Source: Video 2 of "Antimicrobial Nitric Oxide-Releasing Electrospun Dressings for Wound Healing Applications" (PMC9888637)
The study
The authors electrospin membranes from blends of polycaprolactone (PCL) and gelatin, crosslink them with genipin, load them with an NO donor (N-diazeniumdiolate), and test their material properties, NO release, effects on bacteria and effects on human skin cells.

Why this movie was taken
It is one condition of an in vitro wound gap assay. HaCaT human keratinocytes stably expressing GFP (green, marks the cells) were seeded in a 2-well culture insert; removing the insert after 6 h left a cell-free gap (vertical here). The cells were grown in medium previously exposed for 24 h to the NO-loaded P25 membrane (25% PCL, 75% gelatin); the membrane itself is not on the cells. Single panel, live widefield fluorescence, 10× objective, one image every 30 min over 16 h (33 frames). Black side bands are empty. No clock or scale bar.

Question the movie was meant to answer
How do the keratinocytes and the gap between them behave over time in medium containing leachates from this NO-releasing membrane?

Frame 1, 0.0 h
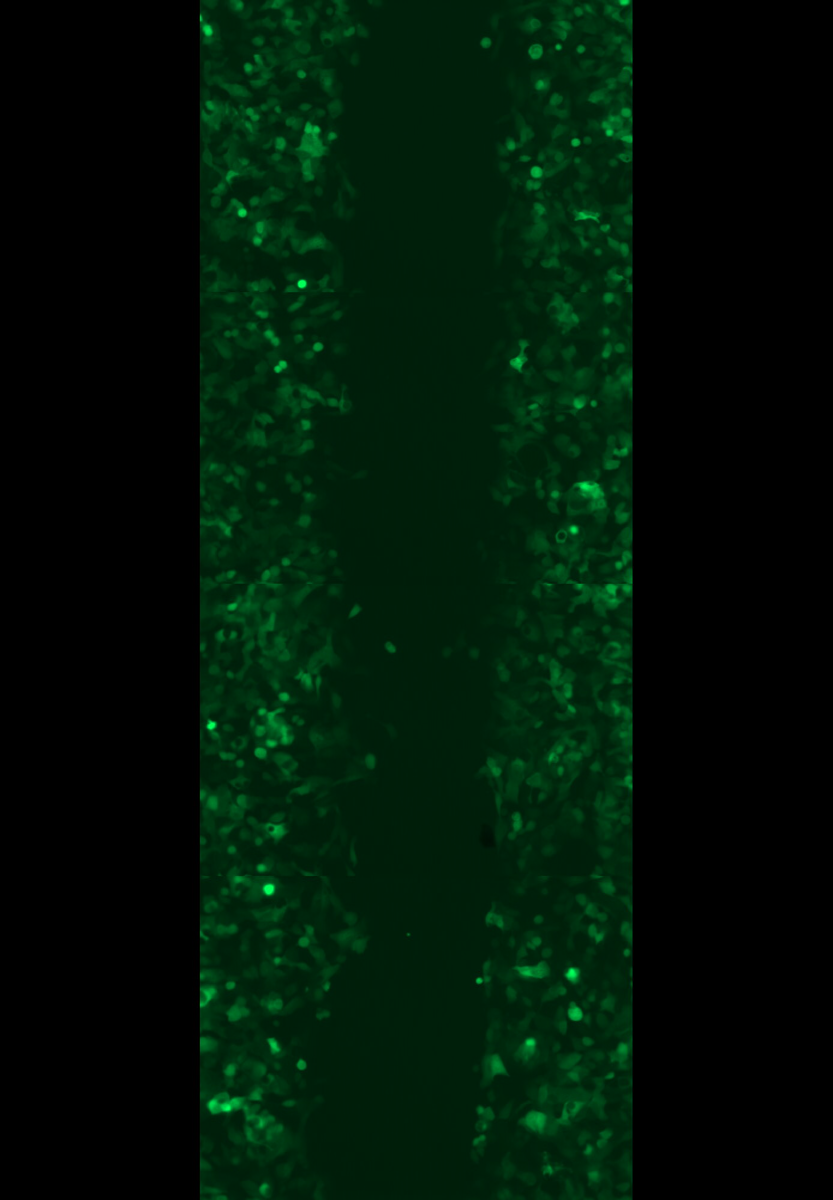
Two sheets of HaCaT keratinocytes face each other across a gap that the culture insert kept free of cells. Because a barrier made the gap, no cells had to be torn, so the main cue is free space rather than injury. In keratinocyte cultures generally, edge cells respond to such space by extending Rac-driven lamellipodia, gripping the substrate through integrins and pulling followers along through E-cadherin junctions, with EGF-receptor signalling sustaining the advance. Division adds cells more slowly.

The experiment asks whether membrane-conditioned medium supports or hinders this. Low NO can promote keratinocyte migration, while high doses can arrest or kill cells. NO itself is short-lived, so the cells probably meet mainly nitrite, any remaining donor and material leachates.

At this point closure has barely begun: the gap is open along its whole length, with only a few isolated cells inside it. The margins are ragged, and some edge cells are already flattened or elongated, so they are attached and polarising. Many others are still compact and round, as expected soon after seeding, although mitotic or dying cells would look similar. GFP brightness varies widely, reflecting expression level and cell thickness, so the dark spaces within the sheets may hold dim cells or be true holes.

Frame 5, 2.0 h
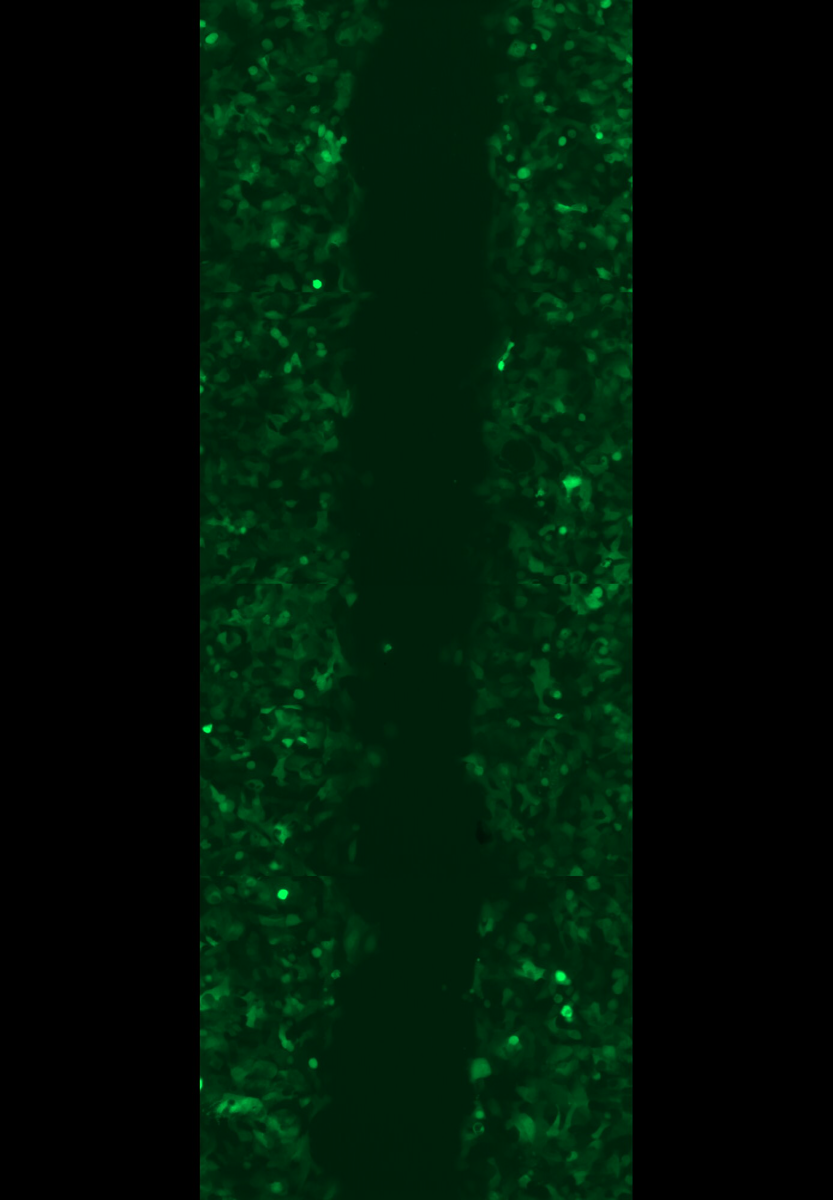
Both keratinocyte sheets have begun advancing, and the gap has narrowed by roughly a sixth, though it remains open throughout. The start is gradual: the margins hardly move in the first half hour, and the cells then speed up over the two hours. That build-up fits cells still spreading and polarising after the barrier came off. The medium has not blocked early migration; only a control could show whether it speeds or slows it. Cells several rows behind the margins also shift toward the gap, at first somewhat more slowly than those nearer the front, while the isolated cell in the middle barely moves, so this is sheet movement from both sides rather than drift. Edge lamellipodia probably pull the followers through E-cadherin junctions, with followers perhaps also crawling.

A bright round cell near the left margin is carried inward yet stays round for the full two hours. That is long for mitosis, so it is more likely poorly attached or dying and riding on its neighbours. Elsewhere, fewer cells look compact, consistent with continued spreading after seeding. A bright cell near the right margin narrows into a body with a thin tail, suggesting rear retraction during migration, although partial detachment is possible.

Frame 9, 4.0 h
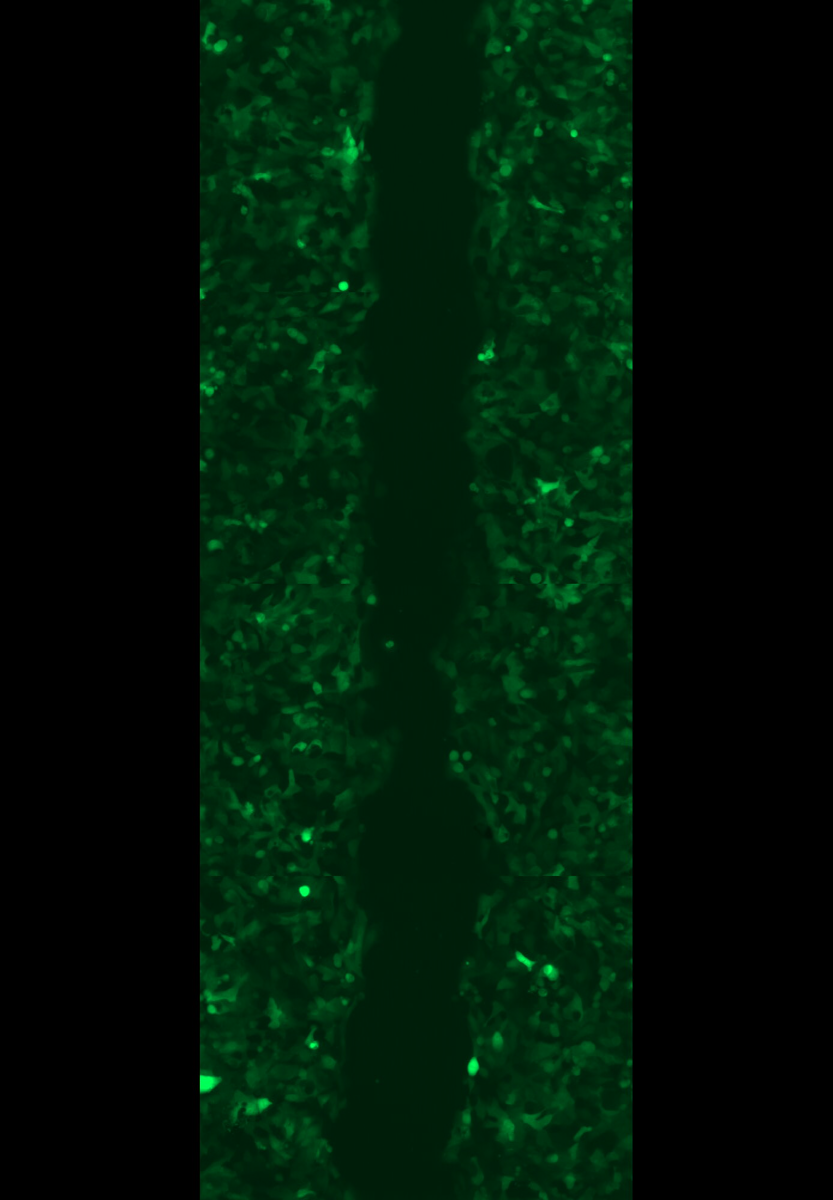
The two keratinocyte sheets keep closing on each other from both sides without a pause, so the gap as a whole has lost roughly another quarter of its width. The pace already differs along the margins: the middle loses about a third of its width, the upper part somewhat less and the lower part only about a fifth, probably because traction, density or cohesion vary locally. Bright cells well behind the margins travel about as far as the edge itself. The followers are therefore moving with the front, probably coupled through cell-cell junctions and partly crawling themselves. Several stretches of margin are now fronted by dim, flattened cells forming a smoother, continuous border. These thin cells are probably the broad lamellae pulling on the substrate. The stranded cell in the gap stays put as the sheets approach it.

The bright tailed cell at the right margin bends and becomes a lobed, vacuolated cluster beside a round body. It could be breaking up, or two overlapping cells could be changing shape; whole-cell GFP cannot tell them apart. Two bright cells in the left sheet stay round while carried inward, again too long for normal mitosis. Such cells are few, so the medium is not causing obvious widespread death.

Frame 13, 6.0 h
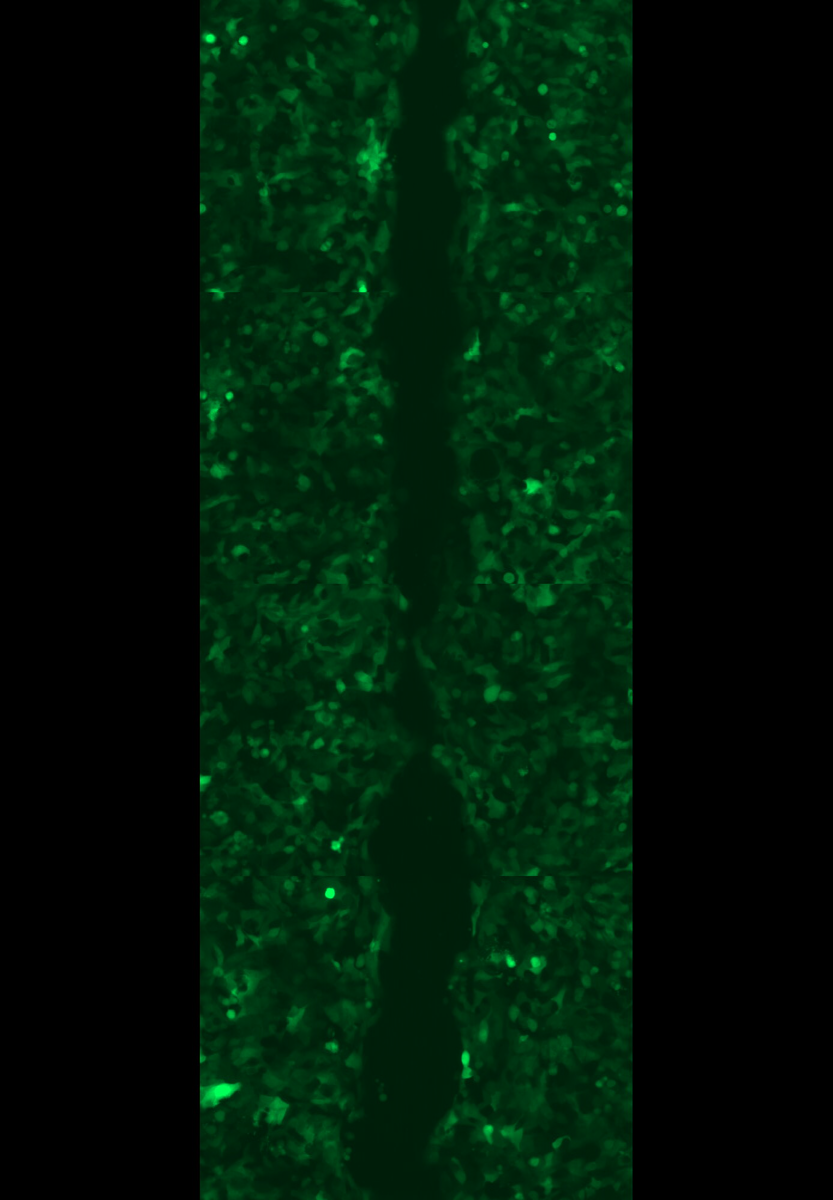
The two keratinocyte sheets keep advancing without a pause and nearly meet for the first time, where lobes already projecting from both margins face each other. Only a hairline remains there, and GFP cannot show whether thin lamellae already touch or have formed E-cadherin junctions. The gap again narrows by more above this neck than below it, so closure stays uneven. It is probably set by the head start of the lobes and local differences in traction, density or cohesion. The left sheet has almost reached the stranded cell, which never spread; it is now a dim, blurred spot just ahead of the margin, so it may be loosening from the substrate rather than joining the sheet.

Further down the right margin, a bright oval edge cell rounds up fully at 5.0 h, splits into two lobes with small blebs by 5.5 h and is a pair of bodies by 6.0 h. That sequence and speed fit mitosis and cytokinesis, so a front-row cell probably divides while its sheet advances. Just behind the same margin, a bright elongated cell breaks into beaded pieces by 5.0 h, probably dying. The lobed cluster at the upper right margin draws out into a pointed shape and moves with its sheet, which fits living cells changing shape. None of this slows the sheets, so the medium still permits collective migration.

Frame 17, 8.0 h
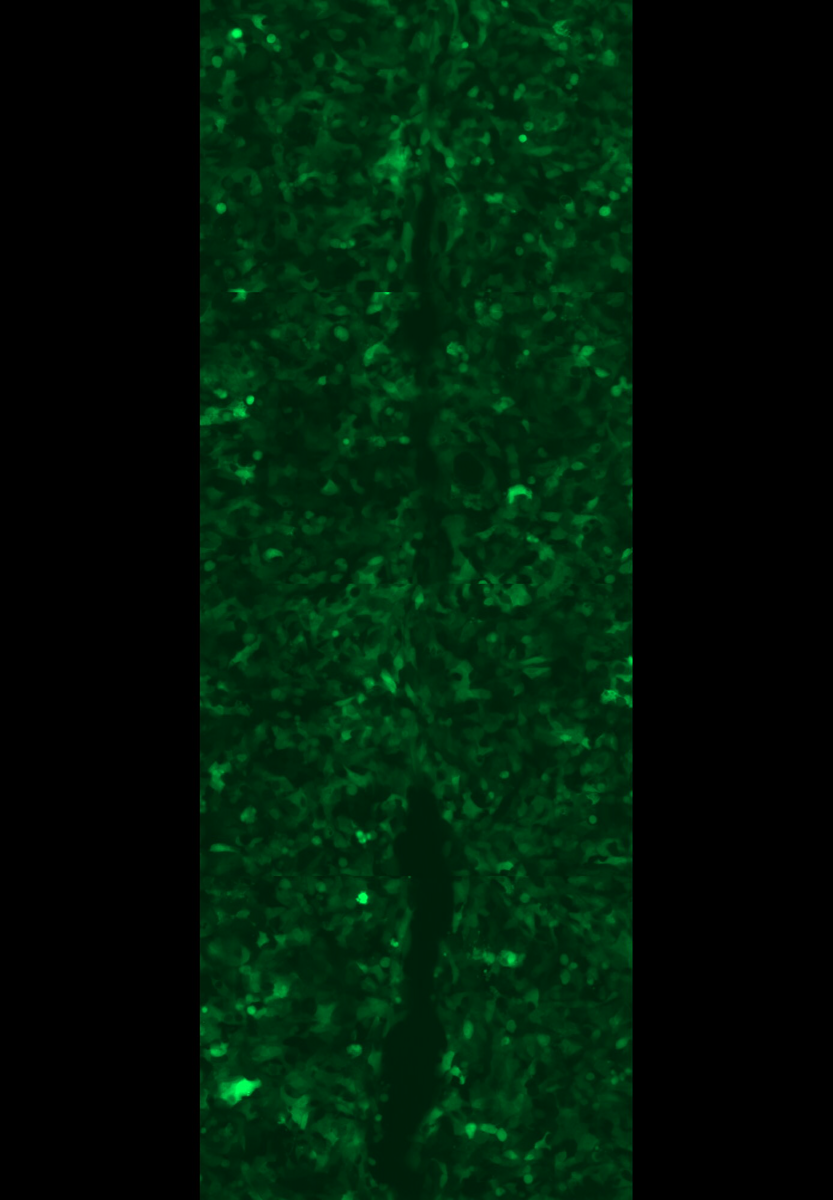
The two keratinocyte sheets have now met and appear continuous through the middle of the gap. Closure starts at the earlier neck by 6.5 h and extends mainly upward, while the narrow top end comes together separately by about 7.5 h; by 8.0 h a thin seam is left between these two contacts. New E-cadherin junctions have probably begun to join the fronts, though GFP cannot show them. The lower gap remains open but has lost slightly more than half its width, while its upper tip moves down only slightly. Advance of both fronts therefore explains most closure, with little zippering from the neck. The lower margins now advance about as fast as the upper ones; they still have more gap to cross because they moved more slowly between 2 and 6 h.

The two bodies from the earlier probable division at the lower right margin flatten into separate spread cells and travel with the front, which supports a division and shows that both can reattach. A bright, previously round cell in the lower left sheet turns angular at 7.0 h, then lobed, suggesting blebbing during death. A nearby edge cell shrinks and brightens by 6.5 h and stays a small compact body, probably also dying. Their neighbours keep advancing without a visible break in the margin, so these isolated losses do not stop collective migration in this medium.

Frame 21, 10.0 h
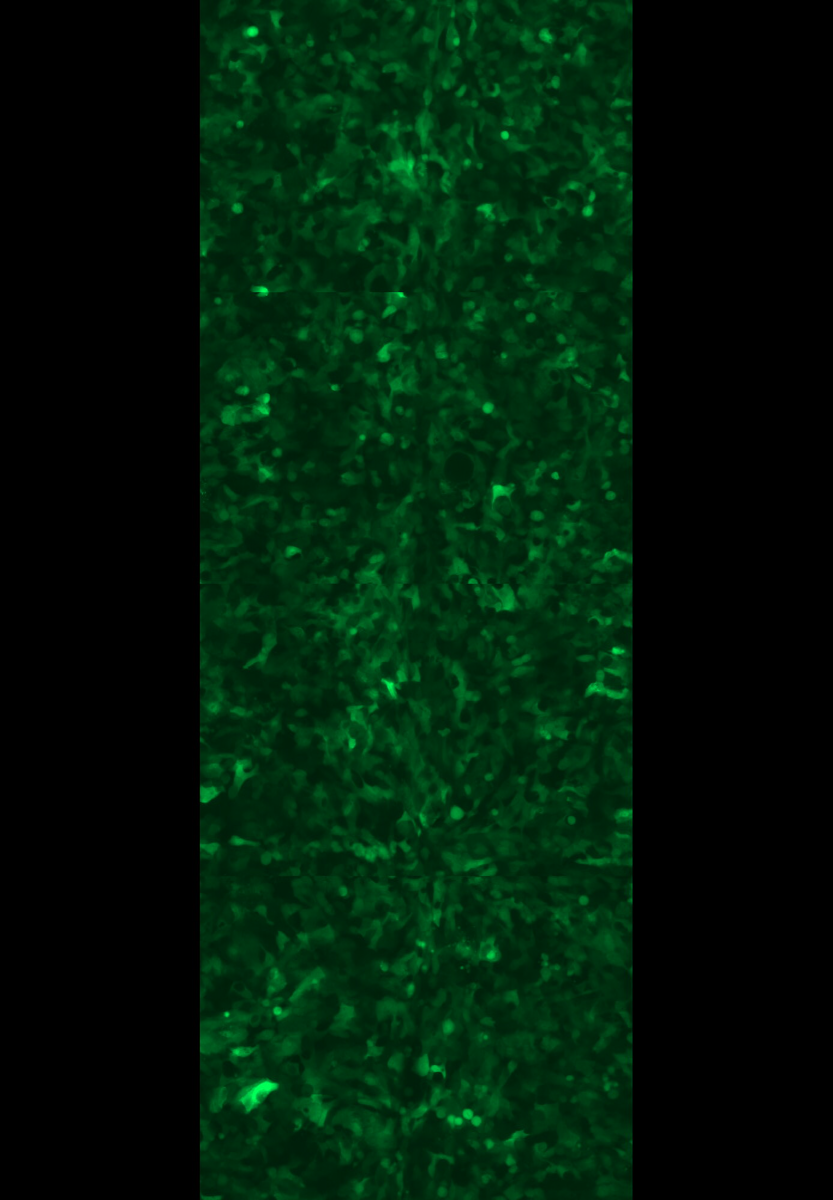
The two keratinocyte sheets have now closed the lower gap, so no clear cell-free lane remains by 10.0 h. The narrower stretch closes to a slit by 9.0 h and the wider pocket below only by about 10.0 h, with both margins advancing similarly and little zippering. Starting width alone does not explain this late closure: the lower gap began about as wide as the upper one, which closed some two hours earlier, so its slower advance between 2 and 6 h mattered. The upper seam also fills with GFP, though dim stretches could be thin cells or tiny unresolved gaps. The fronts have probably begun to build E-cadherin junctions and lose their free-edge lamellipodia (contact inhibition of locomotion). The slowdown begins beside the upper seam, while cells farther back, and those behind the last open pocket, keep moving inward.

The blebbing cell in the left sheet sheds fragments by 9.0 h, is still there at 9.5 h and is gone by 10.0 h, probably detached, with no hole visible where it sat. The shrunken edge cell persists and is carried to the seam. In the right sheet, level with the middle of the seam, an elongated cell rounds up at 9.0 h and lies as a two-part body by 9.5-10.0 h, probably another division. Deaths and divisions are both sparse, and neither interrupts closure in this medium.

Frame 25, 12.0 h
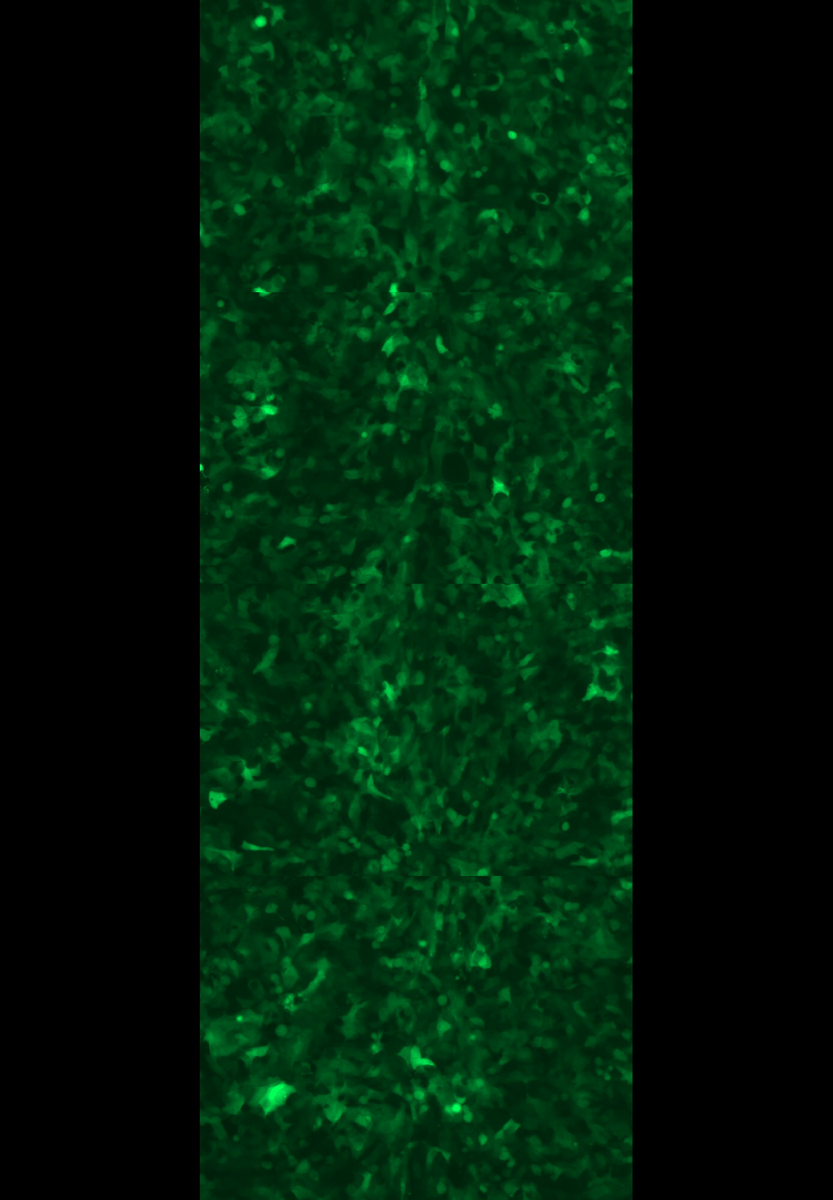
With no free edge left, the keratinocytes shift from closing the gap to settling and rearranging as one sheet. The merged sheet stays joined, and travel dies out from the seam outward: cells at the seam are nearly still, whereas those farther back on both sides keep pushing inward at about half their closing speed until 11.0 h. By 12.0 h the right side and the upper left have stopped, and only the lower left, including its large bright cell, still creeps inward, where the gap closed last. This spreading halt fits contact inhibition of locomotion plus crowding, with residual push from the lower left probably relaxing. Near the lower seam, the two bright cells that probably came from the earlier division at the right margin, separated by a thin dark space at 10.0 h, come together by 11.0 h and stay in contact, so local closing continues. Cells along parts of the seam remain elongated parallel to it, perhaps squeezed between the fronts. A dim central stretch persists. It stays brighter than the open gap was, which favours low-GFP or thin cells, though a small hole is possible.

In the lower left sheet, a round cell brightens at 10.5 h, becomes irregular by 11.0 h and granular and lobed by 11.5 h, probably apoptosis. Its neighbours stay in place, so the loss remains local.

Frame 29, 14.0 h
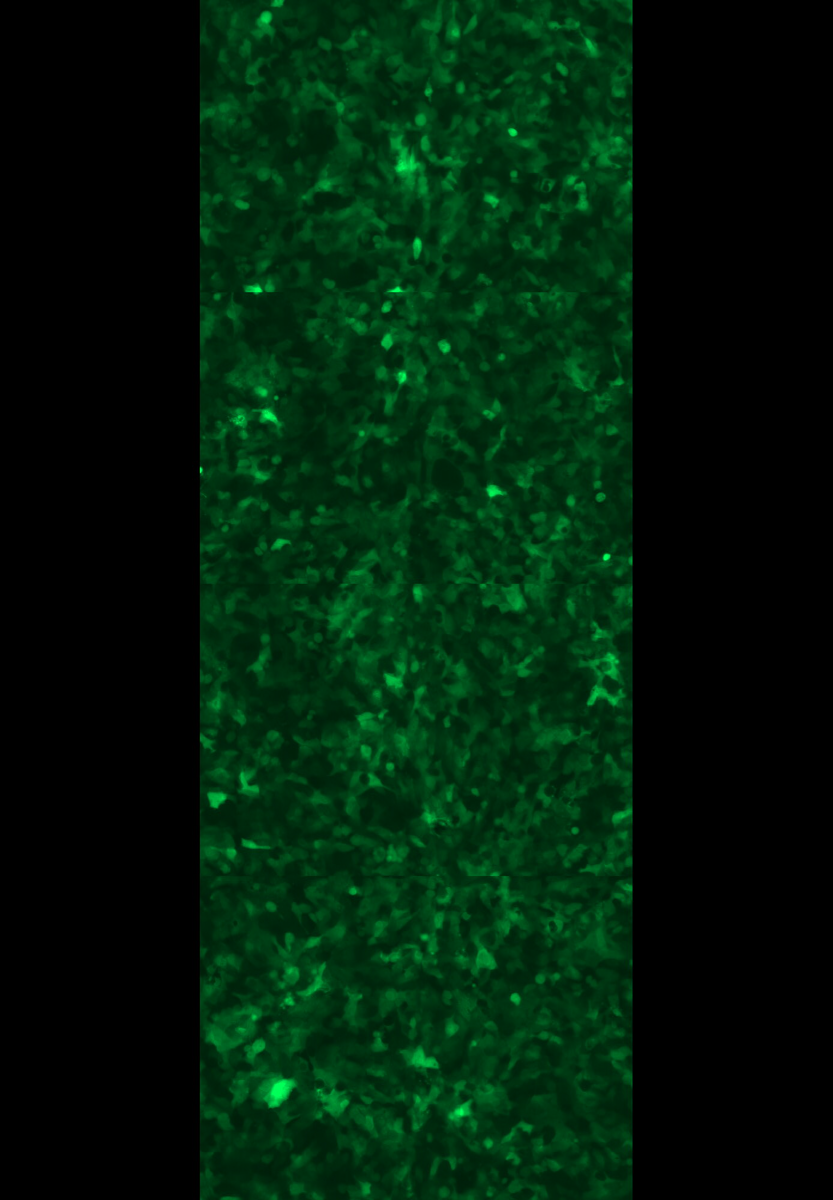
The joined keratinocytes have stopped travelling inward and are now mostly changing shape in place, with a slight creep back from the seam. In the middle and lower parts, cells on both sides drift outward by 14.0 h at no more than about a quarter of their closing speed, while the upper part is nearly still. The opposite directions on the two sides argue against stage drift. The large bright cell at lower left stops and draws in its outer edge, so the left sheet's leftover inward push has faded. The halt fits contact inhibition and crowding, perhaps with maturing E-cadherin junctions; the small recoil probably reflects release of compression built up as the sheets met, or pulling by cells behind. The seam stays closed and becomes harder to pick out at the top, where elongated cells lose their alignment.

Near the upper seam, a crescent-shaped cell shortens and becomes compact by 13.5 h, with no division visible by 14.0 h; loss of spreading under crowding or slow death fits better than mitosis. Another appears bright and ragged at 12.5 h, then becomes a smooth spindle by 13.5 h, probably narrowing and thickening. To the right, a ring-shaped cell with a dark centre turns angular and dims; a vacuole or an engulfed GFP-dim cell could explain it. The dim central stretch remains unresolved. The sheet stays intact, with no widespread late toxicity visible.

